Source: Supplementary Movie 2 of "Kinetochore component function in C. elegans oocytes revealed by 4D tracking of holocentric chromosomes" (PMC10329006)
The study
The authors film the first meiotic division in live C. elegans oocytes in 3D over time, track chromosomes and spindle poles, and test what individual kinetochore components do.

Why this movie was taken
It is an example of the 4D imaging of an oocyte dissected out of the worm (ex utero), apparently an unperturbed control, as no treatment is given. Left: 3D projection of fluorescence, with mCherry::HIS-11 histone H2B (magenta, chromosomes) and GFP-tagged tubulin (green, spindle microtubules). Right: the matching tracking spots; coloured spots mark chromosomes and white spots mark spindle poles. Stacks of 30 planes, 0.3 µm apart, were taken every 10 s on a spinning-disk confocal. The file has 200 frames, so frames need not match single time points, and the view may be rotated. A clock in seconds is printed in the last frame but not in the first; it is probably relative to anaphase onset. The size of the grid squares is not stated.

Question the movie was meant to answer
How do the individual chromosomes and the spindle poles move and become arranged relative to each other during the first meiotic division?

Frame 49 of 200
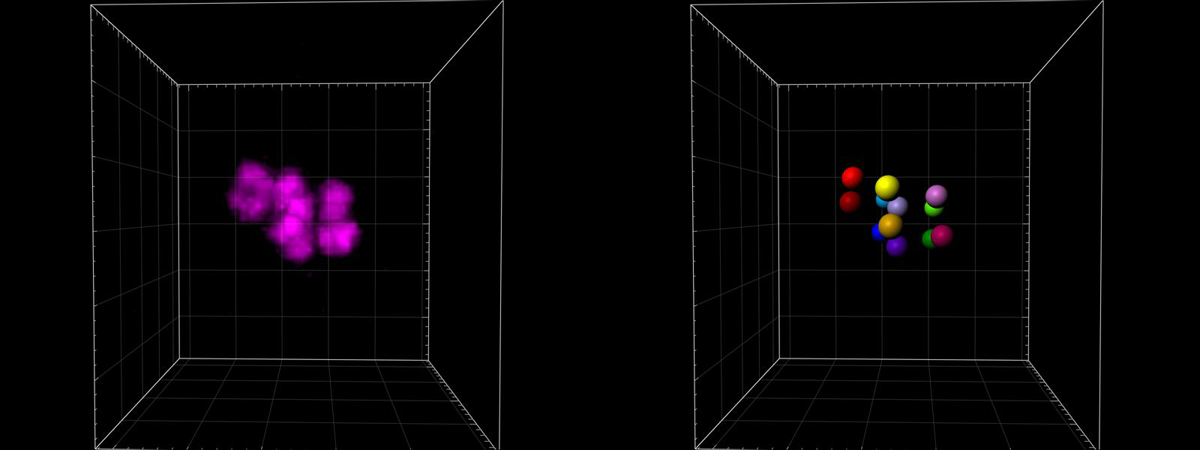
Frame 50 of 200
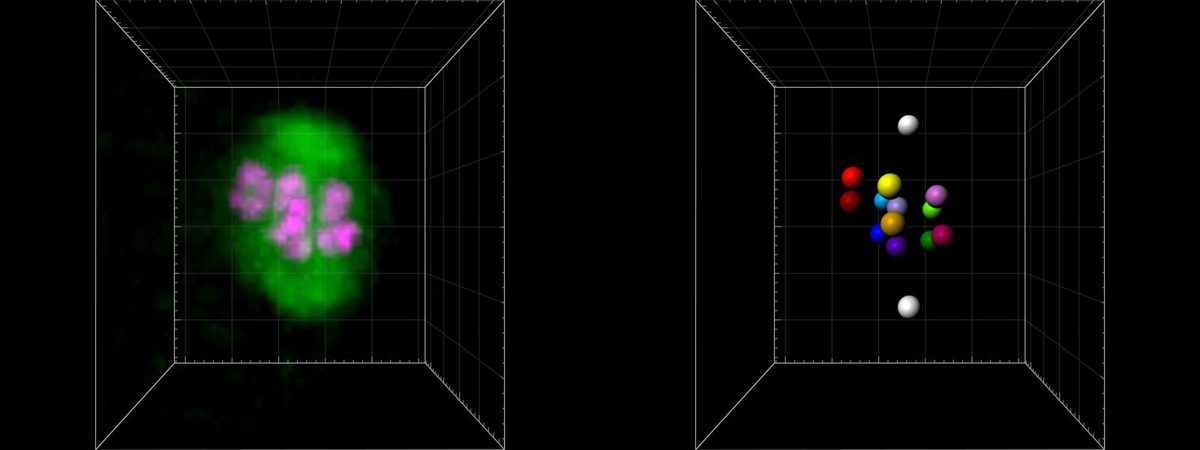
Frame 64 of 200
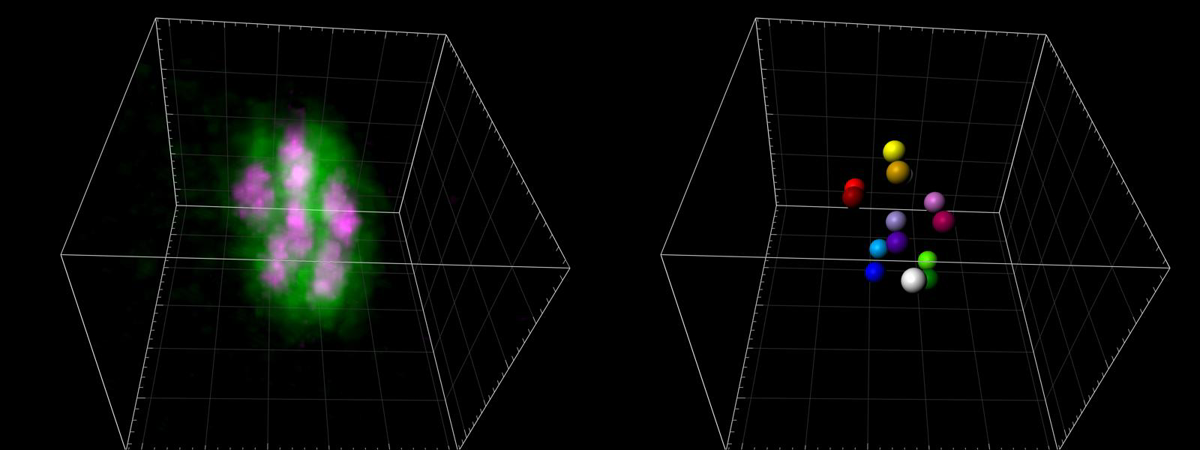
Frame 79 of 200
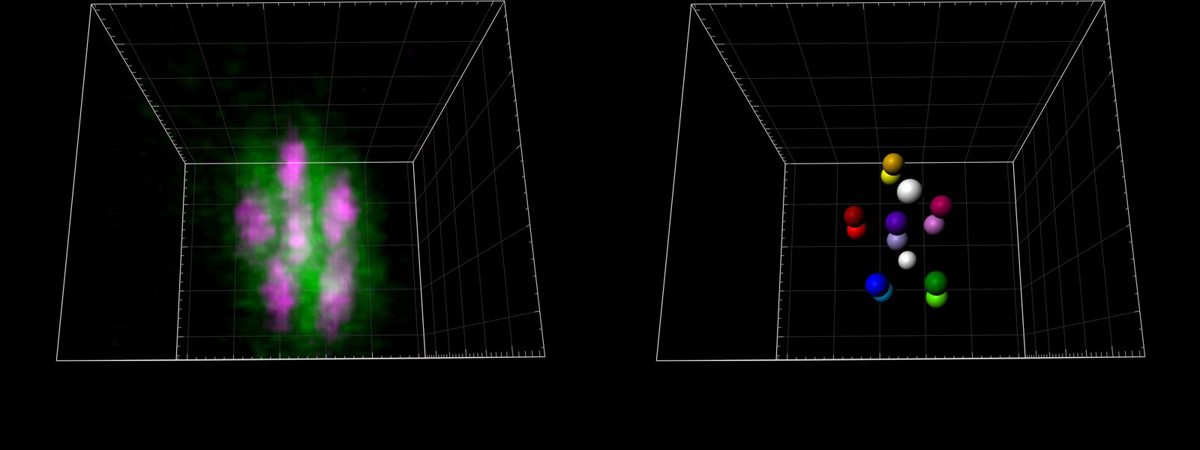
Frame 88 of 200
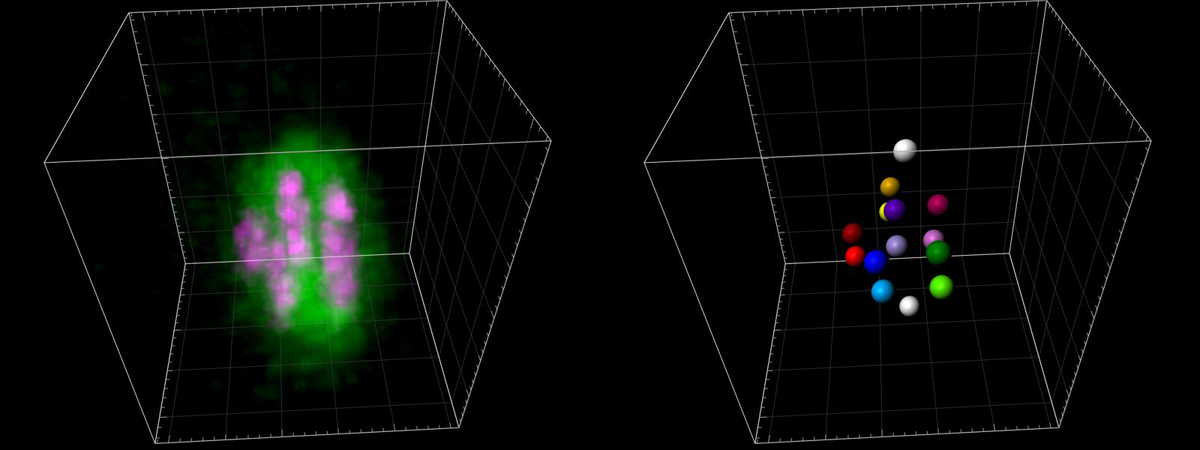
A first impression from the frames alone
One bivalent is wide, dim-centred and ring-like while the others are compact. The ring is not confined to -172 s. A broad body with a dim centre and several lobes around it is already visible in the held stack (frames 46-52, 91-97), and persists in later stacks until about -144 s. In the near end-on view it is broader and more mottled than the other bivalents. The same bivalent has the shortest tracked homolog gap and starts off-centre, so shape, spacing and position may share a cause. Guesses: two crossovers or a central crossover holding the homologs at both sides, a different chromosome (for example X), or a bivalent turned so its cruciform face is seen.

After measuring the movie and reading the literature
Edge chromosome pair is squat and faintly ring-like
In one dividing worm egg, the chromosome pair at the spindle's edge has its two partners closer together than the other pairs we could measure (5 of 5 early 3D images) and shows a small enclosed dim spot in 4 of 5, but a bold ring in only 1 of 5, and its cause cannot be read from the movie.

Each C. elegans meiosis I bivalent appears as two histone lobes, one per homolog, with a histone-poor zone between. The source paper's linescans show that dip across 29 control bivalents. The question is whether the outlying bivalent is truly ring-shaped.

What cannot be tested comes first: there is no crossover label, chromosome identity, raw stack or second control oocyte. One test I could run went against my first explanation. Simulated pairs of convex lobes, blurred and projected, almost never produced an enclosed dip as deep as the one here, so simple blur of two round lobes is not enough.

The claimed interval holds five independent stacks of one bivalent, because the first hundred frames rotate a single stack. An enclosed dip sits at this pair's midpoint in 4 of 5: about 0.10-0.13, 0.07, 0.30 and 0.11 of the rim, and none in the fifth. A bold ring is therefore 1 of 5, at frames 107-110. In the held stack the dip fades when the view is tilted. Other pairs showed fewer or smaller dips in most of these frames, but blue and gold reached 0.21 and 0.18 in single views, and because other bivalents overlap one another the comparison is unequal.

The firmer result is spacing. The tracked homolog centres are the closest of all measured pairs in 5 of 5 stacks, with four or five of six pairs measurable: 24-26 pixels in the held stack, against best-view maxima of 38-43 for four others. Tilt is excluded in that stack but not later. Gold is shorter in three later readings (121, 125, 170), partly hidden. Bivalent length is near the published mean, within a spread of roughly 1.5-2.3 µm.

The best reading is that two homologs lie unusually close and nearly meet at their edges around the ordinary dim midzone; I put this at 0.6. Cup-faced lobes can give such a dip without filtering, but not with the filter I assumed, whereas a true torus keeps a faint one. The authors filtered their stacks with unstated kernels, so a genuine ring or a central crossover stays open. Multi-crossover fusion chromosomes often misalign and form bridges; this pair does not evidently do so.

The paper plots the midzone and size variation but, in the parts I read, does not remark on a ring. Neither other movie is a fair replicate. Seen: spacing and dip. Untested: cause. Interest is low.

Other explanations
1. Crossover-dependent arm geometry, such as a central crossover (about 0.17). For: short, broad body with joined edges; off-centre crossovers give asymmetric cruciforms; the simulated torus keeps a dip after filtering. Against: no label; four stable lobes not seen.
2. Two crossovers (about 0.04). For: would join homologs on both sides. Against: oocyte pairs regularly receive one crossover (21/21 unfused diakinesis nuclei with one chiasma); no evident lag or bridge here.
3. A particular chromosome such as X (about 0.07): untestable, no label.
4. Noise alone, or simple blur of convex lobes (about 0.12). For: bold ring in 1 of 5 stacks, dip absent at 114 and lost on tilting. Against: simulation; recurrence at the same place in 4 of 5 stacks; spacing short in 5 of 5.
5. Tilted bivalent: rejected in the held stack, not tested in the later ones.

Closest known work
Nearest opened: PMC10329006 (source): two-lobed bivalents with a histone dip and variable gap; what is left is one bivalent with a persistently short gap and a partly enclosed dip. PMC7508374 (opened by passages): engineered fusion chromosomes with excess crossovers have multiple chiasmata, mispatterned ring complexes, wider bivalents, congression defects and anaphase bridges; the present pair is not a known fusion and shows no evident bridge. PMC8949218 (review, opened by passages): one off-centre crossover gives asymmetric cruciform bivalents; it cites Altendorfer et al. 2020 on crossover position, which my search did not find and I have not read. PMC13387615 (opened by passages): oocyte pairs regularly receive one crossover; double crossovers nearly five-fold rarer than in sperm. PMC5684144, PMC4481507: search hits only, not opened.

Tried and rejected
My earlier mechanism, blur of two rounded lobes closing the gap: not supported by simulation. My earlier wording 'single-stack event': too strong; a faint dip is in 4 of 5 stacks. Counting rotated frames as repeats: rejected. Tilt in the held stack: rejected. Saturation: 81-132 of about 6,400 chromatin pixels at frames 50-114, red lobes mostly below 210, so clipping is not the cause. Dim centre as unique: rejected. The fill-hole measure also flags red at frames 18-36 (0.12-0.33), 139-148 (about 0.2) and 169-185 (up to 0.35), and other pairs up to 57 of 113 grey levels (pink, frame 152); red is overlapped there and gaps between neighbours count, so the detector is not specific outside the isolated view. Brightness per bivalent and a link to late alignment were not tested.

